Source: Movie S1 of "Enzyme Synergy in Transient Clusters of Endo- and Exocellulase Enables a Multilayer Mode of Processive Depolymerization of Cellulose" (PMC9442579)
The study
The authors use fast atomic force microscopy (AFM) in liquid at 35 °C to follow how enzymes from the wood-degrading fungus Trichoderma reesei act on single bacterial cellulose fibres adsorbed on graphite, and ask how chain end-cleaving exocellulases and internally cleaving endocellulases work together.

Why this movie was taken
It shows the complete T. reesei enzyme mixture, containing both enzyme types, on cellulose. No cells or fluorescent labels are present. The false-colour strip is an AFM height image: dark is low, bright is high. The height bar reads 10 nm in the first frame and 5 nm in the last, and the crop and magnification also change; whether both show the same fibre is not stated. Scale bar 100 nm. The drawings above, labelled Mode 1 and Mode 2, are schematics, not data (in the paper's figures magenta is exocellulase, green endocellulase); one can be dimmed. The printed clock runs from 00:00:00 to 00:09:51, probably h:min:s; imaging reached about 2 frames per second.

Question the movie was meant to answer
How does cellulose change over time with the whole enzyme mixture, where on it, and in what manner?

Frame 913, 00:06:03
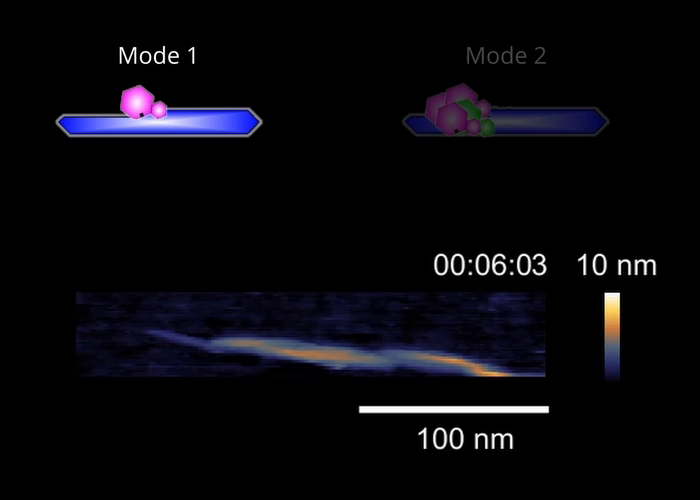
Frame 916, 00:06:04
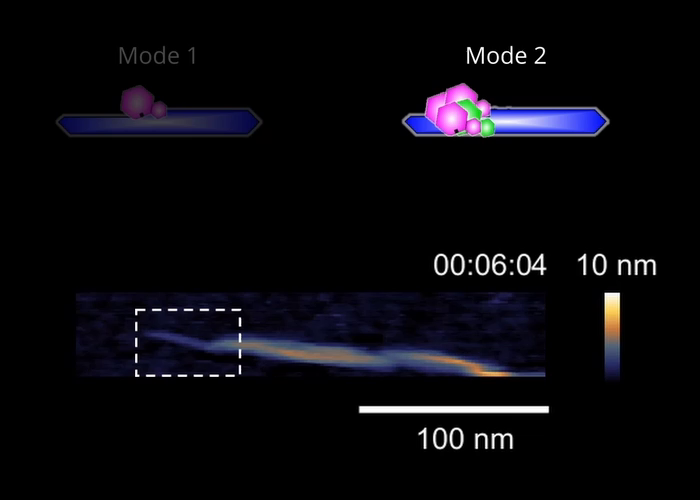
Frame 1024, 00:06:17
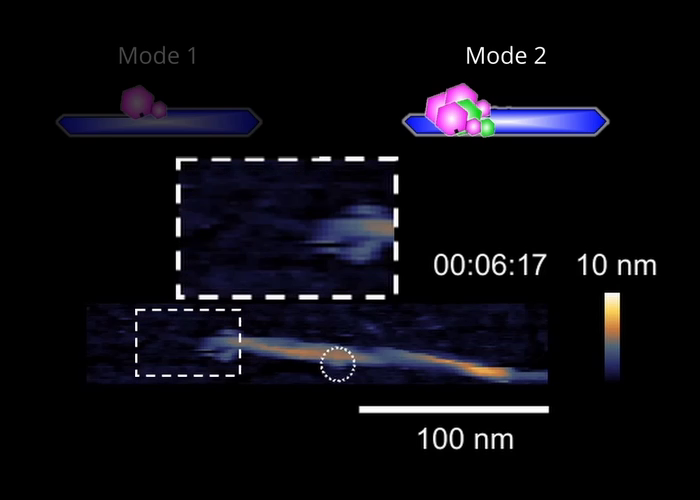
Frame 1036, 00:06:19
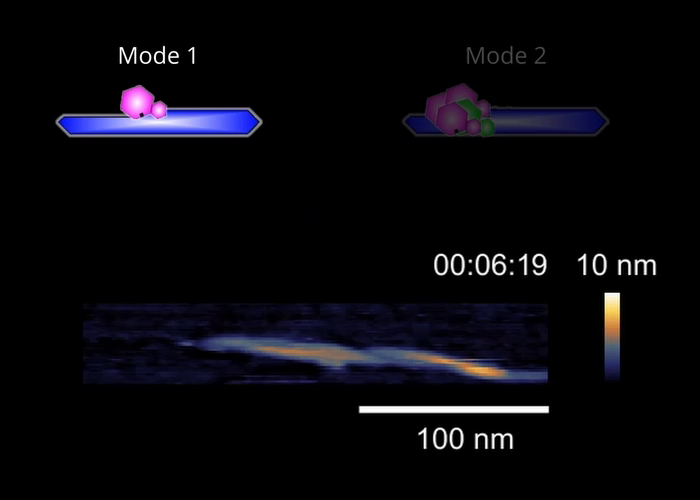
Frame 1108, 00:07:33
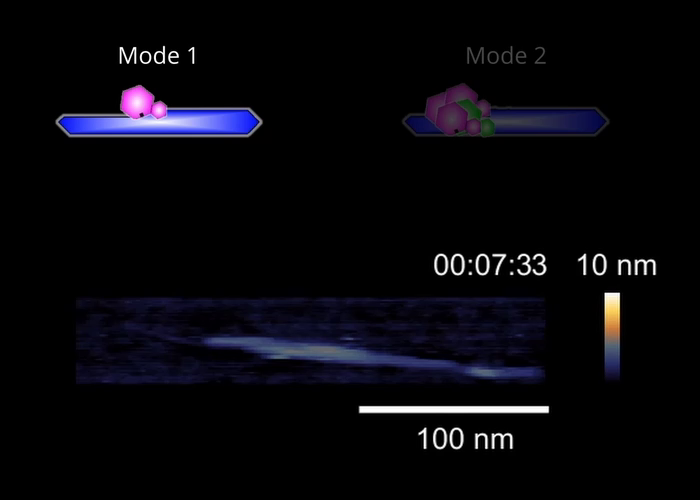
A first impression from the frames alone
The two ends behave differently: the right side retreats leftward, while left ends thin in place without steady retreat. Seen: the tapered left tip stays almost fixed from about 1:55 to 6:08 while it gets lower. The left body end then holds its place through 7:33, and thins to a second filament that keeps its length until it vanishes. The right side is eaten back repeatedly in one direction: the low stretch spreading leftward at 7:09-7:21, the strip shortening from its right tip around 7:57-8:04, and the limb lost at the right around 9:45. The circled protrusion at 3:34-3:39 and the lumps at 6:06-6:08 also shift leftward. The notes describe these separately. Established: chains in native cellulose are parallel, Cel7A starts at reducing ends and Cel6A at non-reducing ends. Inference: one exocellulase direction may dominate on this fibre, so enzymes enter on the right and run off on the left. A protrusion seen further right at 6:14 than at 6:12 is a counterexample unless it is a second molecule.

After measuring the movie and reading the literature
Enzymes thin one cellulose fibre from both sides
On the one fibre measured, fungal enzymes lower the cellulose on both sides at different times, with the left side losing height first, so the claim that only the right side is eaten back does not hold.

The claim was that this fibre has two unlike ends: the right is eaten back leftward while the left thins in place, so one exocellulase direction may dominate. The tests that would settle the cause (resolved fibrils, tagged chain ends, many fibres, Cel6A alone) cannot be run here. What can be tested is where one fibre loses height, and when. I converted colour to height and followed contours along it.

Part of the description is right. The faint left tip stays almost fixed from 2:02 to 4:45 before fading. After about 7:00 a low stretch opens inside the right side and spreads leftward, and the remaining tail is then lost. In the closing seconds the right limb goes first, although streaks and a detached lump make tip disturbance possible.

The contrast itself fails. The left loses height first, and its 4-nm contour moves 53 nm rightward between 2:02 and 6:00. From 3:05 to 6:03 three of three right-hand contours are nearly still, and that side lowers in place by about 2.4 nm. The first reader followed the low left tip and missed the tall block beside it. No right end is in view before about 7:10.

Some measurements lean the first reader's way. Best-fit shifts on the right are leftward in 7 of 8 windows, but translation is the best model in none. On the left they are rightward in 7 of 8, and translation is best in only three. Linked author-drawn circles give seven leftward and four rightward moves, which is not significant. Neither side shows an established moving front.

Two display faults matter. The clock falls from 7:33 to 7:02 at frame 1111 while the picture continues, so later printed times seem about half a minute early. The scale bar later shrinks without a matching change in the strip.

None of three other movies shows a general rule. S4 resembles the claim only across two neighbouring fibres, and in S2 one fibre goes left to right.

Figure 2a already shows this fibre, and its caption describes a preferred direction with shortening and thinning. The group's 2021 paper reports one direction per fibril but opposite directions among fibrils of a fibre, even without Cel6A. Loss from both sides of a bundle at different times is therefore expected. That separate fibrils are attacked in turn is my inference; plain local thinning remains possible. The finding is ordinary, and its directional inference is not supported.

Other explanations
(1) One exocellulase direction dominates, entering on the right and leaving on the left (first reader). About 0.1. For: leftward shift sign in 7 of 8 right windows, 7 against 4 circled links, left body limit fixed from 6:22 to printed 8:26, real right-side loss after 7:00. Against: left height is lost first, left contours move rightward for minutes, the right contours are still from 3:05 to 6:03, and the right end is out of view before about 7:10. Needed test, not possible here: unselected drift-corrected tracks over many end-tagged fibres.
(2) Mainly plain thinning of a profile of uneven height, with contour motion as its by-product. About 0.2 alone, more as a contributor. For: thinning or scaling fits best in most windows. Against: abrupt stretch losses.
(3) Drift or its correction. About 0.03. Dip near px 360 and crest near px 330 stay roughly in place while the two flanks move in opposite directions.
(4) Tip disturbance in the closing seconds only. About 0.3 for frames 1381-1462: streaks, bending, detached lump; the authors attribute a loss in Movie S3 to the tip.

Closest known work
PMC8576811 (opened at passages) is nearest: same group and enzymes, bacterial cellulose, AFM; each fibril is degraded unidirectionally, different fibrils of one fibre in opposite directions, explained by fibril orientation and not by Cel6A. Differs: other fibres and a slower, fibre-scale view (the source paper states about 10-fold higher time resolution). Left as new: only the height-contour timing on this one fibre and the display faults. PMC9442579 (source, opened): preferred direction, shortening and thinning. PMC8390518 (opened at passages): Cel7A single-molecule tracking; no end-to-end comparison in the passages read. PMC5638905 (opening of abstract only; not opened).

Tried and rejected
The first height map failed because a dark pixel above the colour bar was read as maximum; corrected, it recovers the obvious features. The first circle detector missed known circles; the second found 14 of 15 calibration frames. A moving front was tested by translation against thinning and is not established. Frames 1111 onward as a replay of 7:02-7:33 was rejected. Movie S2 and S4 kymographs are brightness-only with image jumps, used qualitatively.

